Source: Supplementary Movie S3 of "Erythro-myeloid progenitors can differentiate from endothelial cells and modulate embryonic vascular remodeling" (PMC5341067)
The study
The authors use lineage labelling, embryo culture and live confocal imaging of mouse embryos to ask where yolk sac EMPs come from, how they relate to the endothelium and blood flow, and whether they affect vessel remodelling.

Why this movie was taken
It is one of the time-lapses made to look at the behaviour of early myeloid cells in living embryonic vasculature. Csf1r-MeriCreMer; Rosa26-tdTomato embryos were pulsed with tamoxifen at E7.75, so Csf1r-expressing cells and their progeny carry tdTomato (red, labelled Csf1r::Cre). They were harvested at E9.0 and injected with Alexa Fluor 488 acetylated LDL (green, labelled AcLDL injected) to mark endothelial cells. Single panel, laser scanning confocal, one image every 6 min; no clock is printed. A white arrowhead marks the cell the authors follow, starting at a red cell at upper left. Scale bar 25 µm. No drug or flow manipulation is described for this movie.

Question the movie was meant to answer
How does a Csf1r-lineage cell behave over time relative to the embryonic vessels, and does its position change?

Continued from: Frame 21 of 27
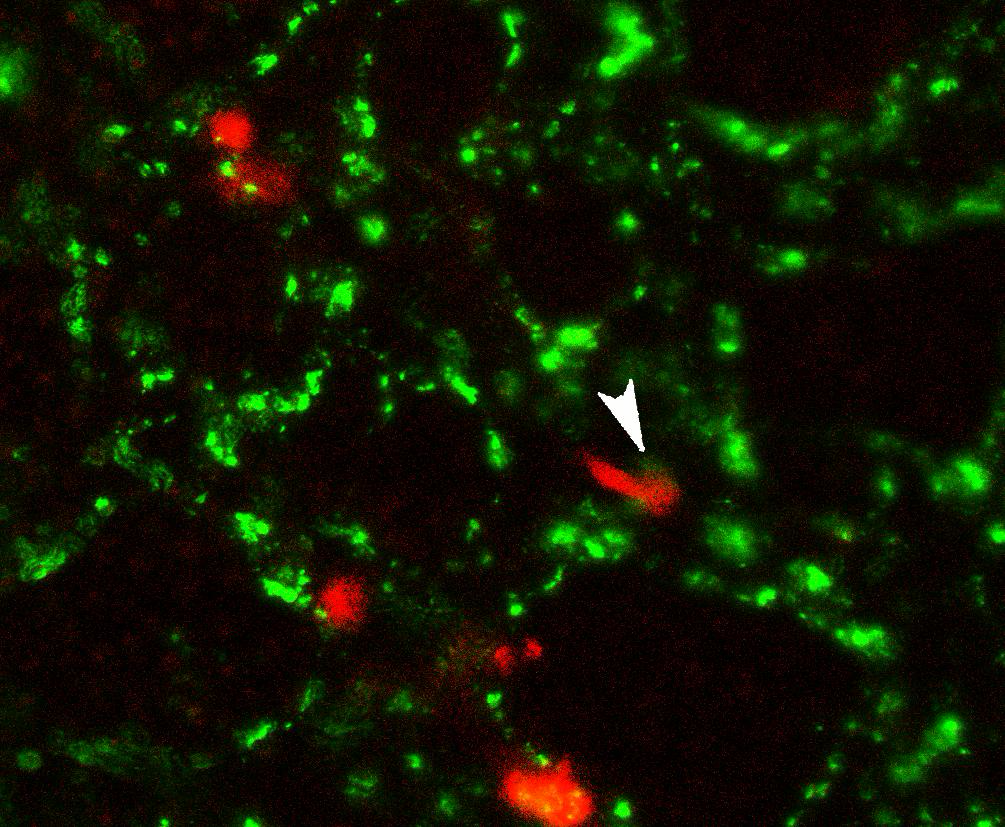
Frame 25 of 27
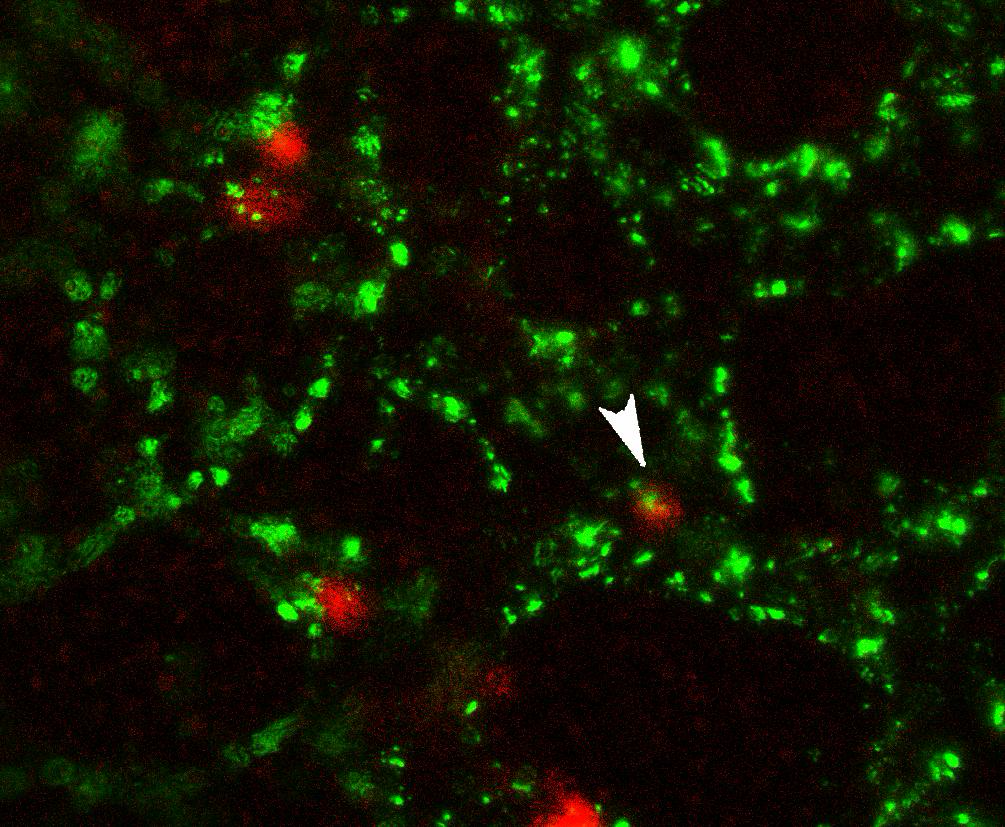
The arrowhead cell settles into a near-arrest. Over 24 minutes it shifts back and forth by up to about 5 µm, with no clear net advance past the AcLDL-marked endothelium beside it. Stronger adhesion or confinement in a narrow segment could hold it there, though neither is visible. The thick extension is gone within one interval, leaving a round cell that had barely moved, so a second labelled cell briefly passing over it is now the likelier reading; rapid retraction remains possible. AcLDL puncta overlie the cell late in this period, and it dims, which could mean uptake or endothelium at another depth as the focus shifts.

The second round cell keeps moving, unevenly: it slips roughly 15 µm along its larger neighbour and ends beside an AcLDL-rich patch. Passing rather than staying argues against stable attachment between them. The neighbour retains its puncta, strengthening the case for uptake.

The oval cell remains anchored, while tissue drift carries the large wall-lining cell partly out of the field. One small tdTomato body fades from view, through loss or defocus. Faint texture inside the large dark space keeps its pattern and moves with the tissue, as flowing blood would not, so this space is probably an avascular island rather than a lumen.

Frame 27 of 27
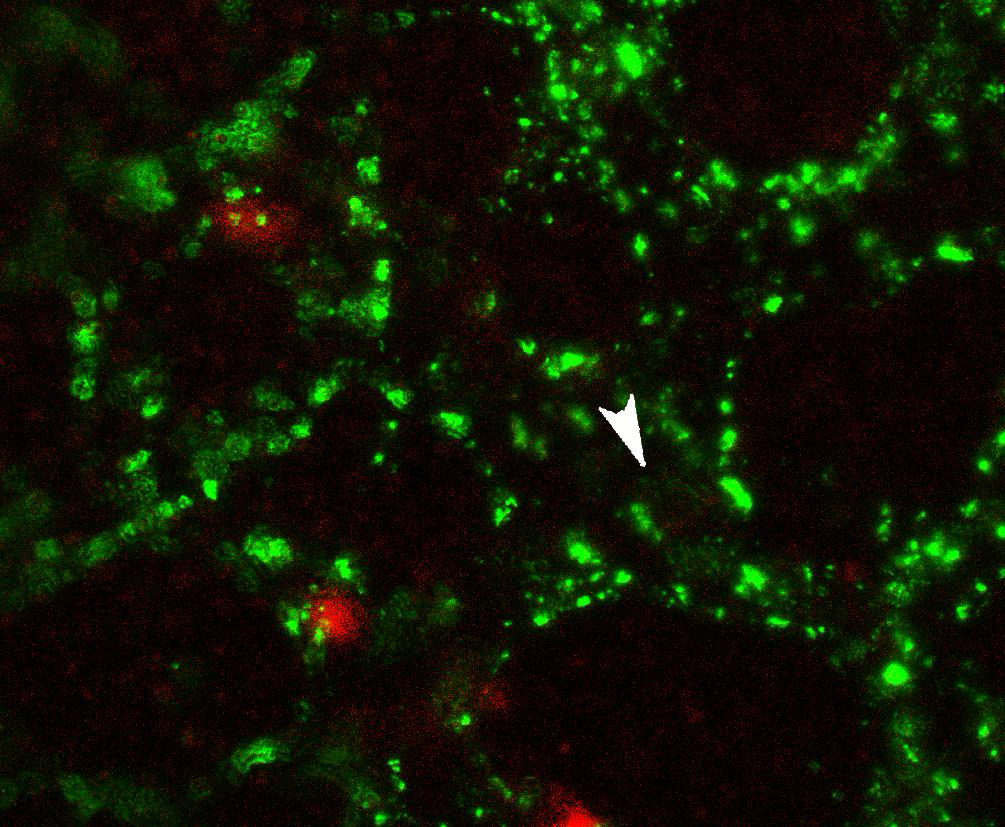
The arrowhead cell leaves the imaged plane within one 6-minute interval, so its near-arrest was temporary. Only a faint trace remains at first, and no clear cell body can be seen by the end. The AcLDL puncta that overlay it stay in place, so most of them probably belonged to endothelium rather than to cargo inside the cell. Adhesion may have failed and flow swept the cell away, or it crawled or sank to another depth; its earlier dimming supports a change in depth. Bleaching or death is less likely, as other labelled cells remain and no debris appears.

The second round cell holds its place beside the AcLDL-rich patch for 6 minutes, then also vanishes. Its larger neighbour dims but keeps its puncta, strengthening the case for uptake or firm wall attachment, although a focus shift contributes. The oval cell persists, while only a sliver of the large wall-lining cell remains in view because the tissue has drifted. The lineage therefore includes mobile cells and cells that hold their place for long periods. The tracked cells' slow pace favours crawling over continuous rolling, but this movie does not show whether they move inside or outside a vessel, or how they leave.

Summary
Early Csf1r expression marked a lineage that contains both mobile and more stationary cells within remodelling embryonic vasculature. AcLDL puncta reveal uptake, mainly by endothelium, although macrophages can also take it up. The arrowhead cell stayed compact and travelled in bursts. It paused for about 12 minutes, then advanced about 15 and 45 µm in two intervals by 24 min. It then alternated slow steps and surges, moved at roughly 2 µm/min from 54 to 78 min, and slowed to about 1 µm/min by 96 min. Such changes probably reflect altered adhesion during crawling, perhaps with brief detachments; published rolling of yolk sac pre-macrophages, about 25 µm per second (PMC5758709), is far faster. It nearly stopped from 120 to 144 min, then left view by 156 min. A second round cell, seen from about 30 min, moved later past the same larger labelled neighbour and also vanished. The oval cell slid in steps of roughly 7–10 µm before 60 min, lost its leading end by 78 min, then stayed round and nearly still. The large wall-lining cell retracted and its body shifted about 10 µm along the wall before settling. Occasional labelled streaks suggest circulating cells and continuing flow, while the whole tissue drifted.

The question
The movie answers this partly. Position clearly changes: the arrowhead cell passes its larger neighbour by frame 5, lies well beyond it in frame 10, and by frame 21 is roughly 170 µm from its start after approximate drift correction. It moves intermittently beside and across AcLDL-marked endothelium, nearly arrests in frames 21–25, and is gone by frame 27. The far smaller shift of surrounding endothelium shows that tissue drift cannot explain this. Its average speeds, about 1–7 µm/min over most intervals, favour crawling over continuous rolling. The large step before frame 5 makes identity partly dependent on the authors' tracking. A single plane without continuous vessel outlines cannot show whether the cell is inside or outside a vessel, or whether it leaves by flow or depth.

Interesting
First, two round cells pass the same larger labelled neighbour (frames 5 and 17–25). A flow streak runs past it in frame 8, on the side the second cell later takes. They may share a vessel route, or the neighbour may provide a transient adhesive or attractive site. The passages are fairly clear, but their cause is uncertain. Volume imaging with a continuous vessel marker, then ablation of the neighbour, could test this.

Second, the large wall-lining cell condenses from a long stretch into a compact body (frames 8–17), and its AcLDL puncta shift along the wall with it (frames 16–18). It could be labelled endothelium or a spread macrophage. I am moderately confident of uptake, but not of identity, and focus change contributes. The dark space beside it is probably an avascular island, because its faint texture moves with the tissue. Staining the same embryo for VE-cadherin, CD45 and F4/80, with three-dimensional reconstruction, would help.

Third, a thick labelled extension joins the arrowhead cell only in frame 21. It is probably a second cell passing over it, but could be a rapidly retracted protrusion; confidence is low. Faster volume imaging with a membrane reporter and multicolour lineage labels would separate these.

